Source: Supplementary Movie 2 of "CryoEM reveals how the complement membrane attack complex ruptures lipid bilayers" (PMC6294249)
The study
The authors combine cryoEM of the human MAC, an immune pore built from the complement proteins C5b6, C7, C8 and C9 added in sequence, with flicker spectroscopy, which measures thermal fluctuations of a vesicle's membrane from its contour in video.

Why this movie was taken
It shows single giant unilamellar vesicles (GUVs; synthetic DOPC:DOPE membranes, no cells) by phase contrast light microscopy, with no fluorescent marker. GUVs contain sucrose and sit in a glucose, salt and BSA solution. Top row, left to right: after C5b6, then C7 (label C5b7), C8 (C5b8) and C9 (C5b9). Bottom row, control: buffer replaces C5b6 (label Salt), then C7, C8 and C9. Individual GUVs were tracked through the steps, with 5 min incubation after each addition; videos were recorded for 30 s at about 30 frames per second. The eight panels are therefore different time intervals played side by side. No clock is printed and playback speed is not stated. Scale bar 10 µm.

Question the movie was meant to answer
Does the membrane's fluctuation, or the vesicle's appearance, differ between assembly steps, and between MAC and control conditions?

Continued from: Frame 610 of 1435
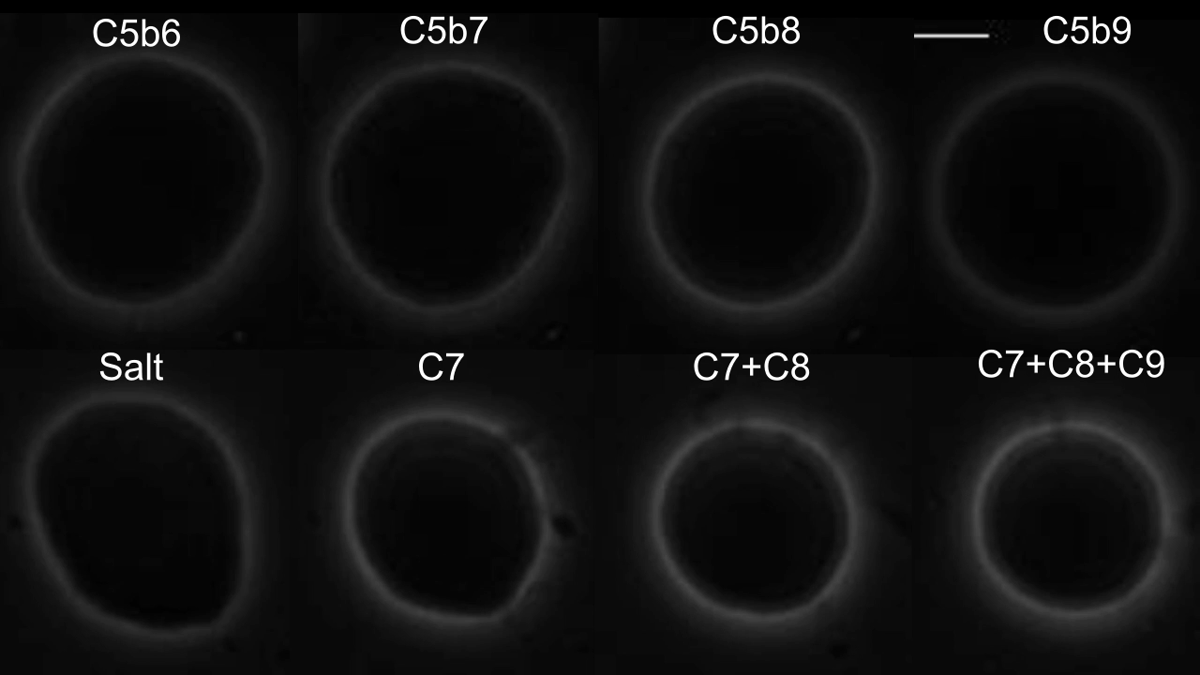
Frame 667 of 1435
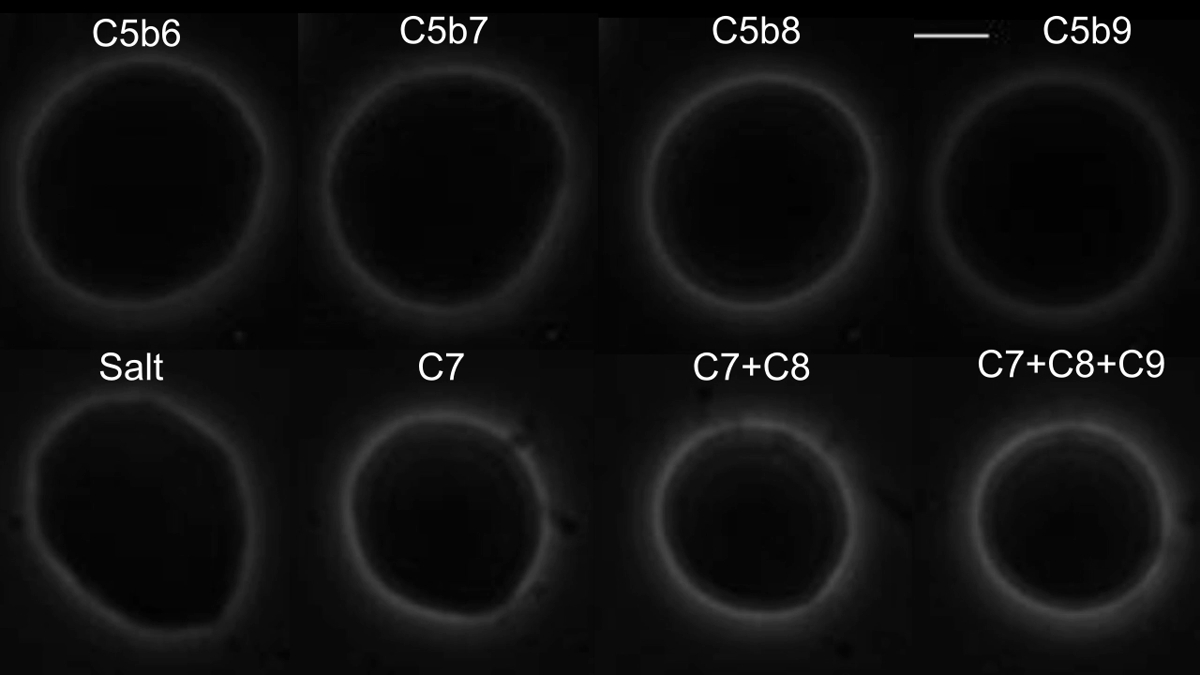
The salt membrane is now in a broad, whole-vesicle bend. Its crown first flattens; then, from about frame 639, the shoulder straightens gradually into a long facet with a blunt corner at each end. By the end the opposite flank has straightened too, so the outline is flattened on both sides and drawn out toward the lower lobe. Paired flattening like this is what a low-order, ellipse-like mode would give, since the enclosed fluid keeps volume nearly fixed and narrowing across one axis must be taken up along another. The lobe keeps its flat underside and sharp corner, consistent with a local constraint.

C5b6 sharpens its blunt corner on the usual side, and C5b7 keeps rebuilding its shoulder above a flat flank, so both remain slack with the same shape bias. The C7 control keeps its cornered bulge, while C7+C8 flattens faintly near its lower end, a small bend at most.

C5b8, C5b9 and C7+C8+C9 show no clear change.

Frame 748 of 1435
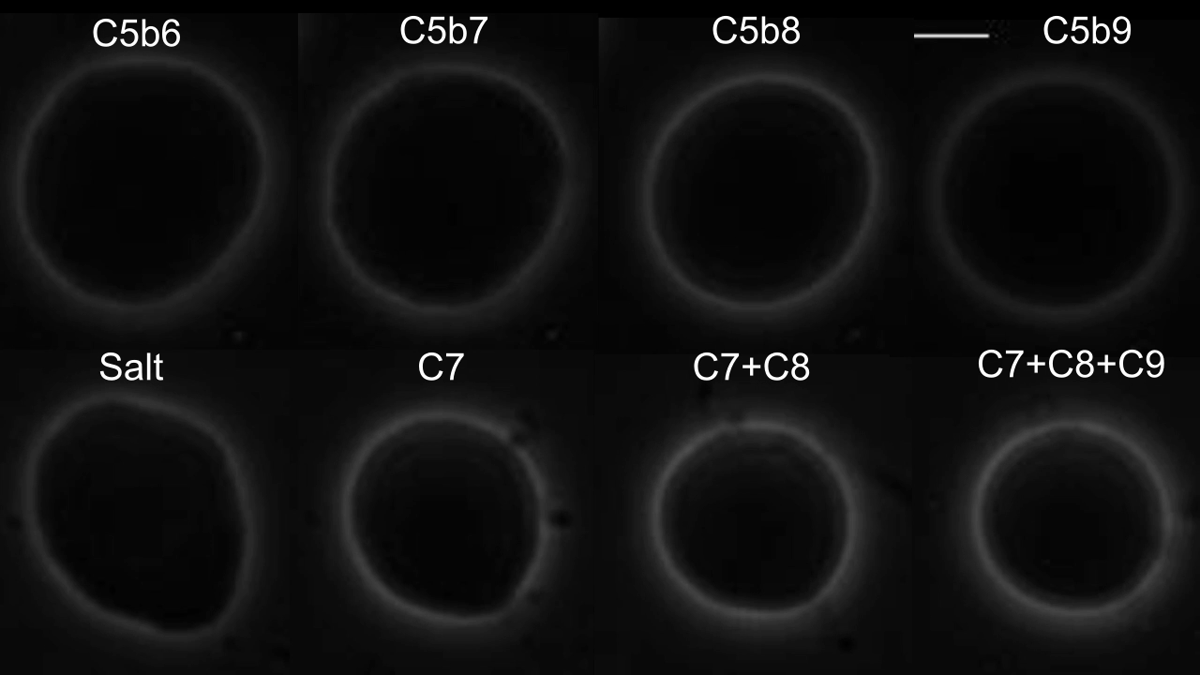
The salt membrane trades its long facet for new bends while staying drawn out. The facet rounds into a broad crown by about frame 681, but the opposite flank remains long and straight, and the vesicle is still about 1.2 times longer than wide at the end. The local bend therefore relaxes much faster than the whole-vesicle elongation, as expected if the longest modes relax slowest. The shoulder then turns angular above a straight, faintly hollow flank near 694, rounds, and partly re-forms. By the end the crown leans to one side, with a long, nearly flat slope across the top. The lower lobe persists with its corner about as sharp as before, while the membrane beside its underside dips slightly, so the corner outlasts changes right next to it.

C5b6 trades its blunt corner for a flatter crown and a straight lower flank, while C5b7 rounds its shoulder and partly fills out its flat flank. Both remain visibly slack. The C7 control's bulge softens but stays, and C7+C8 becomes rounder at its lower end.

C5b8, C5b9 and C7+C8+C9 show no clear change.

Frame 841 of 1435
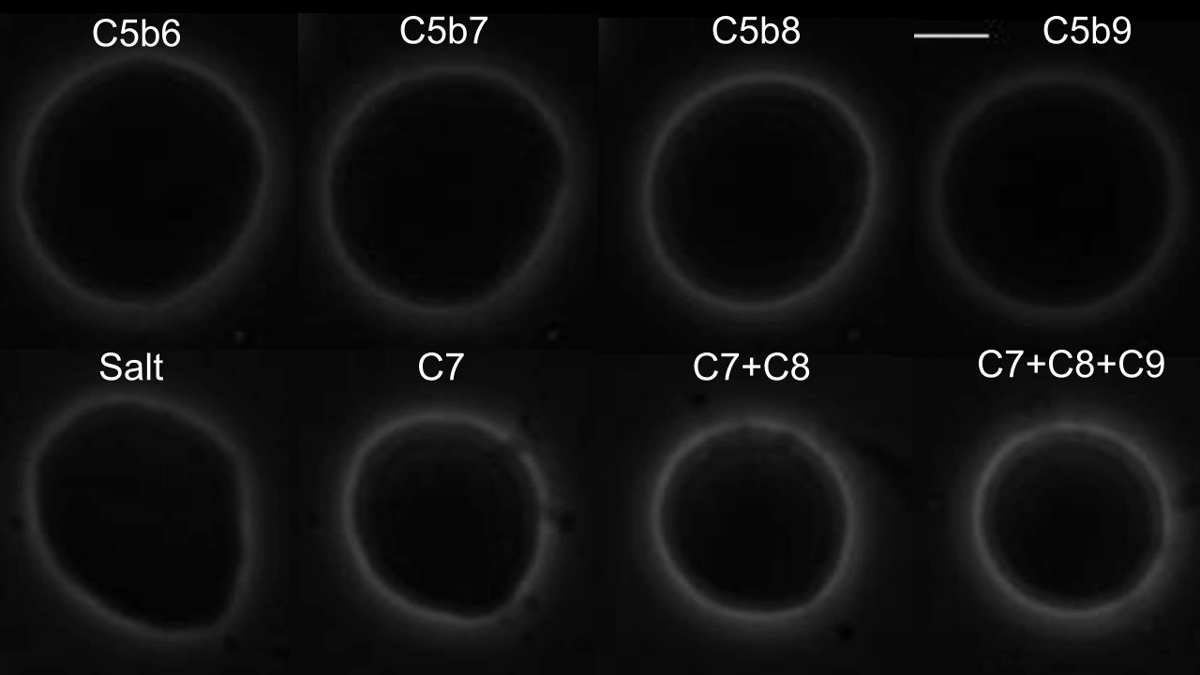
The slack membranes keep borrowing and returning spare area, and bends repeatedly return to the same places. The salt vesicle's sloping crown rounds first. Its shoulder then flattens into a short facet near frame 795, rounds by 810, and squares off again into a blunt corner above a straight, faintly hollow flank. The lower lobe's corner softens a little midway and then sharpens again over a flatter underside, so its sharpness fluctuates while its position stays put. Only one slice through each vesicle is visible, so some area probably moves out of view above or below it.

C5b7 ends with its sharp shoulder and hollow flank rebuilt on the usual side, showing that C7 addition still leaves low tension and reversible bending. C5b6 changes from a flat crown to a more domed one beside straighter flanks. The C7 control's bulge sharpens, and C7+C8 flattens faintly low on one side.

C5b8, C5b9 and C7+C8+C9 show no change beyond flicker, but that flicker is weakest in the MAC row: about 0.3% of the radius in C5b8 and 0.2% in C5b9, against 0.4% in C7+C8+C9. The contrast fits a MAC effect, though different tension in two separate vesicles would also give it.

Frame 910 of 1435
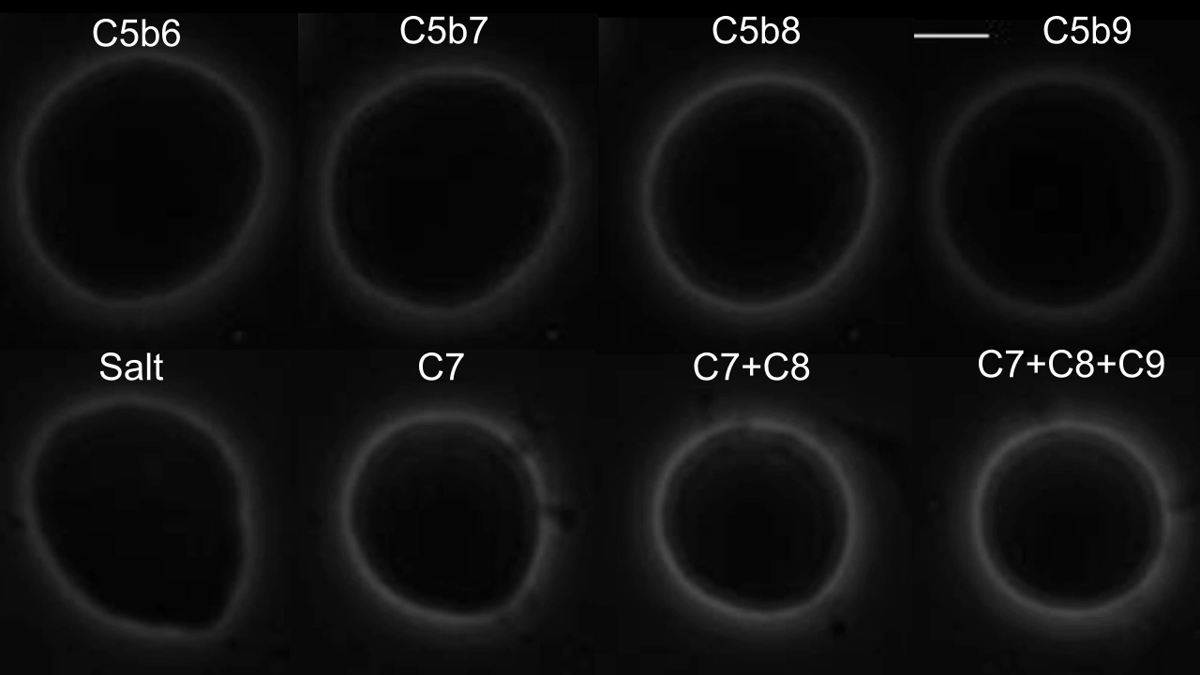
The slack membranes keep making and undoing bends on very different timescales. In the salt vesicle, the blunt shoulder rounds off by about frame 864 and the hollow flank fills outward by 875. Both partly return near 887 and smooth again by 899. By 910 the shoulder is rounded, but the flank dips just above the lower lobe, which ends narrower, with a sharp corner and flat underside. The upper bends therefore turn over within tens of frames while the lobe stays put, consistent with short modes relaxing fast beside a slow or locally held end. Each image is held for about four frames, so these turnovers span only about three new images each and are sampled coarsely. Without knowing whether images were skipped, I would not convert them to seconds.

C5b7 loses its sharp shoulder and ends drawn out along a diagonal above a straight lower flank, so it remains visibly slack. C5b6 bends the same way more gently, and the C7 control's bulge softens.

C7+C8, C5b8, C5b9 and C7+C8+C9 show no clear change.

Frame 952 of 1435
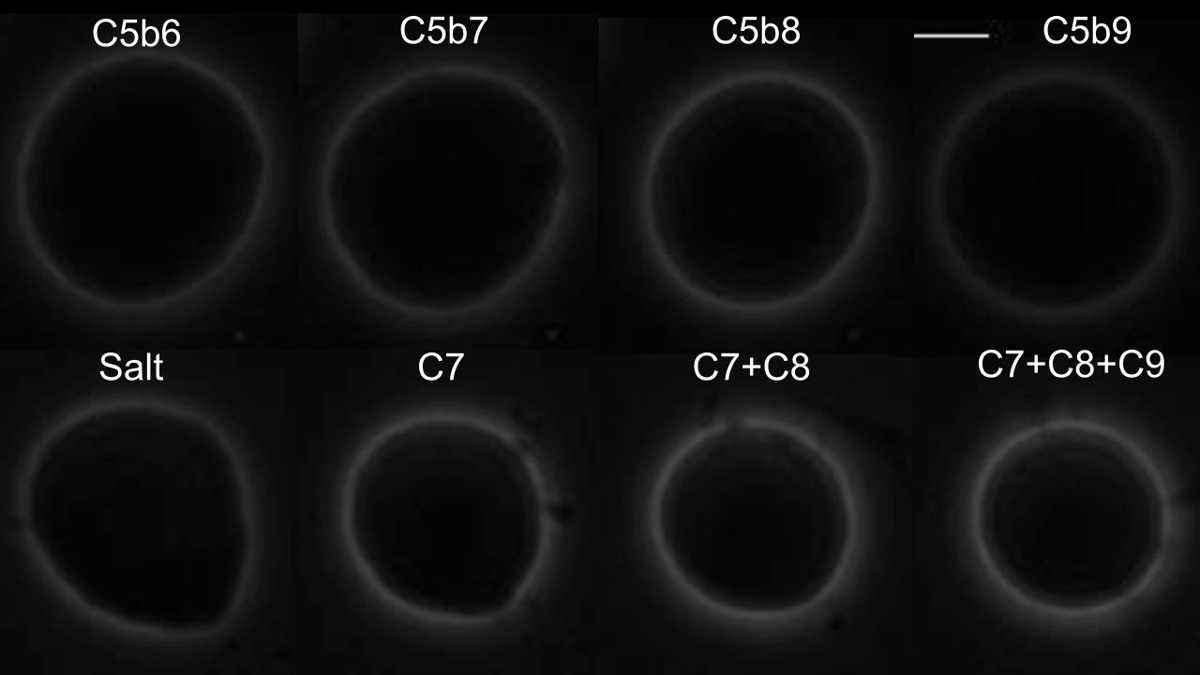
The salt vesicle as a whole now becomes less drawn out, a slow change beneath its quick local bends: its length-to-width ratio falls from about 1.21 to 1.16. Its crown starts domed, its shoulder turns briefly angular near frame 931, and it ends broad and flat-topped with a fuller shoulder. Meanwhile the flank dip above the lower lobe largely fills out, and the opposite lower flank straightens into a long slope running to the lobe. With enclosed volume nearly fixed, the membrane probably widens at the top as the lower flank is drawn in. The lobe itself stays in place, so its corner does not depend on how elongated the vesicle is.

C5b7 regains its sharp shoulder above a faintly hollow flank, having lost it by 910, so its bending after C7 addition remains reversible and biased to one side. C5b6 changes little, keeping a gentle bend on that side. The C7 control's bulge regains a sharper corner beside a straighter flank.

C7+C8, C5b8, C5b9 and C7+C8+C9 show no clear shape change.

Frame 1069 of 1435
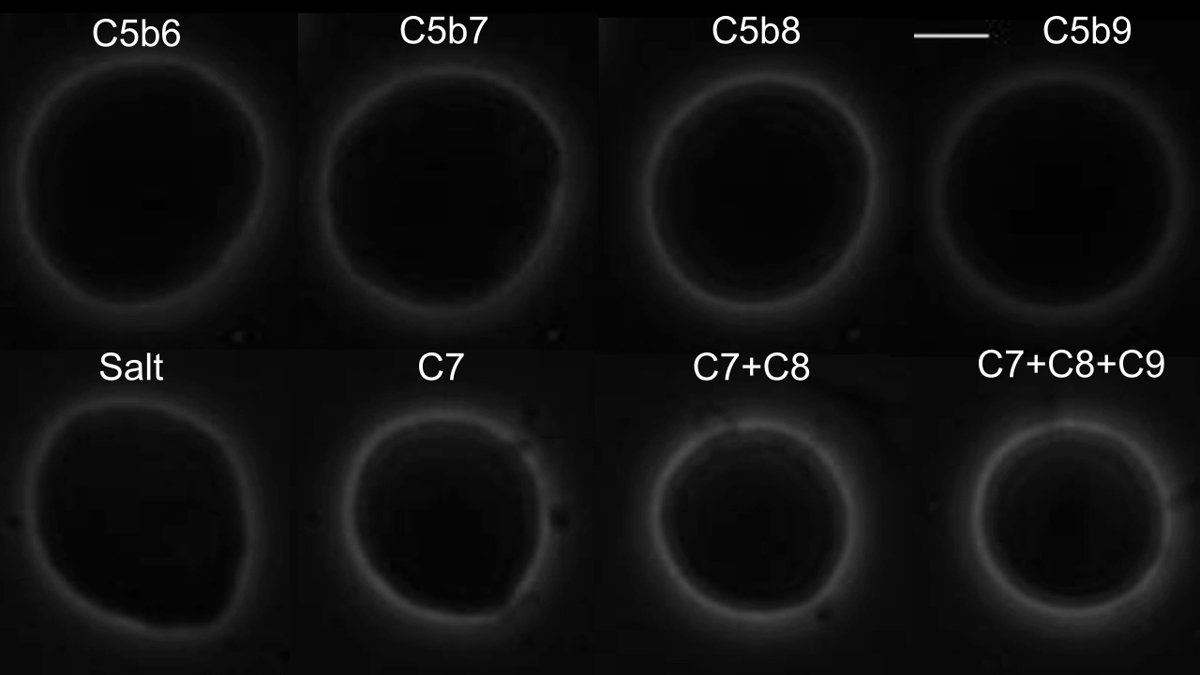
Several bends now coexist on the same slack membranes, as expected if thermal energy excites many undulation modes independently and the outline is their sum. The salt vesicle's crown slopes, rounds, then leans away from its long shoulder, which flattens from about frame 1049 and gives a more faceted top. Its straight lower flank fills outward, while the membrane beside the lobe's underside dips slightly and the lobe stays in place. Small kinks also seem to appear briefly along the crown near frames 1011 and 1049. If real, they are shorter undulations, which I had called too small to see, though they are close to the blur of the rim.

C5b7 keeps its shoulder while the flank below it fills out near frame 1033 and then hollows again, with the opposite lower flank flattened at the end. C5b6 gains a flatter crown and blunt corner. Both therefore keep spare area. The C7 control keeps its cornered bulge.

A small external body drifts in toward the lower rim of C7+C8, closing from about 4 to 2 µm. It had been further off, so it is a mobile particle or loose lipid rather than something fixed to that membrane. The outlines of C7+C8, C5b8, C5b9 and C7+C8+C9 show no clear change.

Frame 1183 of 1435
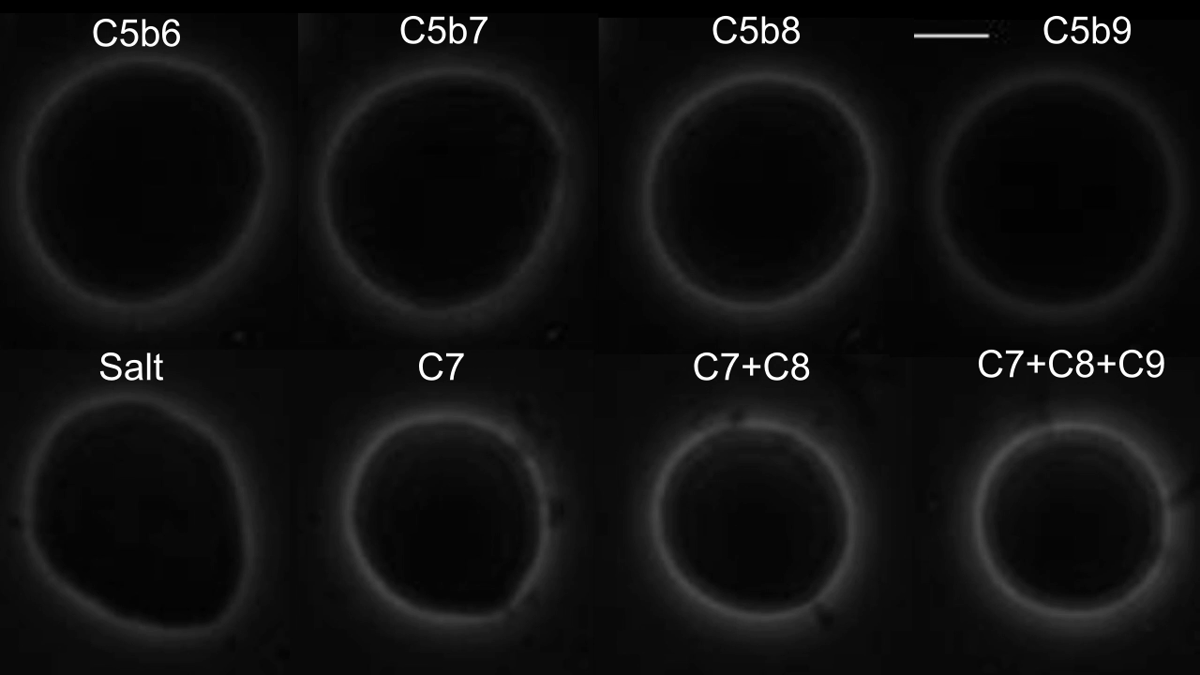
The slack membranes repeat their reversible bends, and the salt vesicle cycles one within this interval. Its long shoulder is drawn in near frame 1107, fills out again by about 1145, and by 1183 has become a slope below a narrower, domed crown. The opposite lower flank is straight to faintly hollow at the end. The vesicle's overall elongation hardly changes, so these are local bends that trade against one another rather than a whole-vesicle stretch.

C5b7 shows its shoulder most sharply around 1093–1107, softens a little by about 1164, then partly rebuilds it, so C7 addition still leaves spare area. C5b6 loses its blunt corner and becomes rounder.

The C7 control keeps its cornered bulge. The small body that drifted toward C7+C8 now lingers about 2 µm from its rim, at the end where the salt vesicle has its lobe. Having only just arrived, it cannot be what shaped that end earlier. The salt vesicle has its own small body, stationary about 3 µm outside the lobe's corner, which is a better candidate for an attachment, though contact is not resolved there either.

C7+C8, C5b8, C5b9 and C7+C8+C9 show no clear shape change.

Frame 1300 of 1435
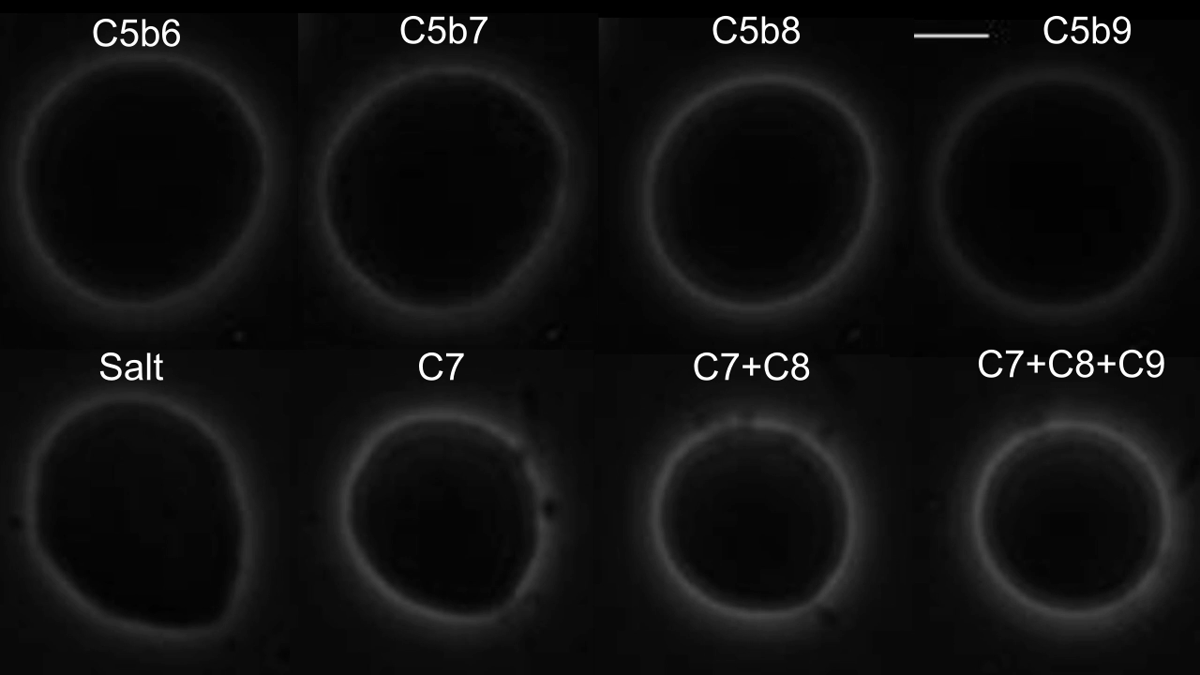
The slack membranes keep drawing on the same spare area, and the salt vesicle now moves from a faceted shape to a fuller one. Its sloping shoulder is flattest near frame 1222, with an angular corner below it, then rounds by about 1241 and fills into a broad dome by 1300. The opposite lower flank loses its hollow and bows outward. The facets have relaxed, but the vesicle stays as elongated as before, about 1.2 times longer than wide, so it is smoother rather than rounder. The lobe stays put, with a flat underside and sharp corner.

C5b7 ends drawn out along its diagonal, with the shoulder prominent above a long straight flank, and C5b6 bends slightly the same way. C7 addition therefore still leaves visible slack. The C7 control's bulge becomes narrower and softer as the flank beside it straightens.

The small body that drifted up to C7+C8 lingers about 2 µm from the rim, close enough to dent its halo. It may have been captured by the membrane or may simply be a slow particle nearby; contact is unresolved. C7+C8, C5b8, C5b9 and C7+C8+C9 show no clear shape change.

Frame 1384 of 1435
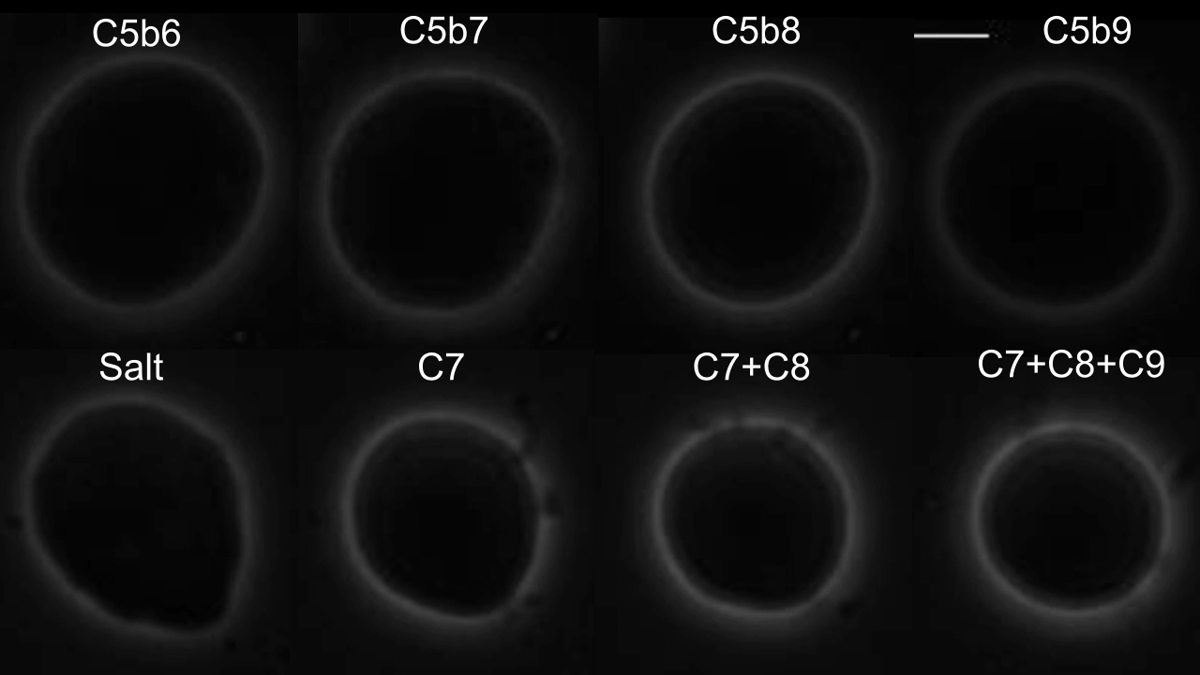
The slack membranes are still turning spare area into reversible bends, now including a local inward one on the salt vesicle's shoulder. Its dome draws into a blunt peak beside a faintly hollow shoulder near frame 1342 and rounds by 1356. By 1384 it has a long flat slope ending in an angular corner. The lower flank also dips beside the lobe's underside, so the lobe looks more distinct while staying in place. A taut bilayer would resist such inward bends, so tension here is probably still low.

C5b7 ends less drawn out, with a flatter top and its usual shoulder above a hollow flank. C5b6 lengthens along the same diagonal with a blunt corner, so both keep their shape bias. The C7 control keeps its bulge.

The body beside C7+C8 slides along the rim and moves out from about 2 to 3 µm, so it is not firmly fixed; a loose tether or a free particle nearby both fit. C5b8, C5b9 and C7+C8+C9 show no clear change, and C7+C8 at most flattens faintly near its lower end.

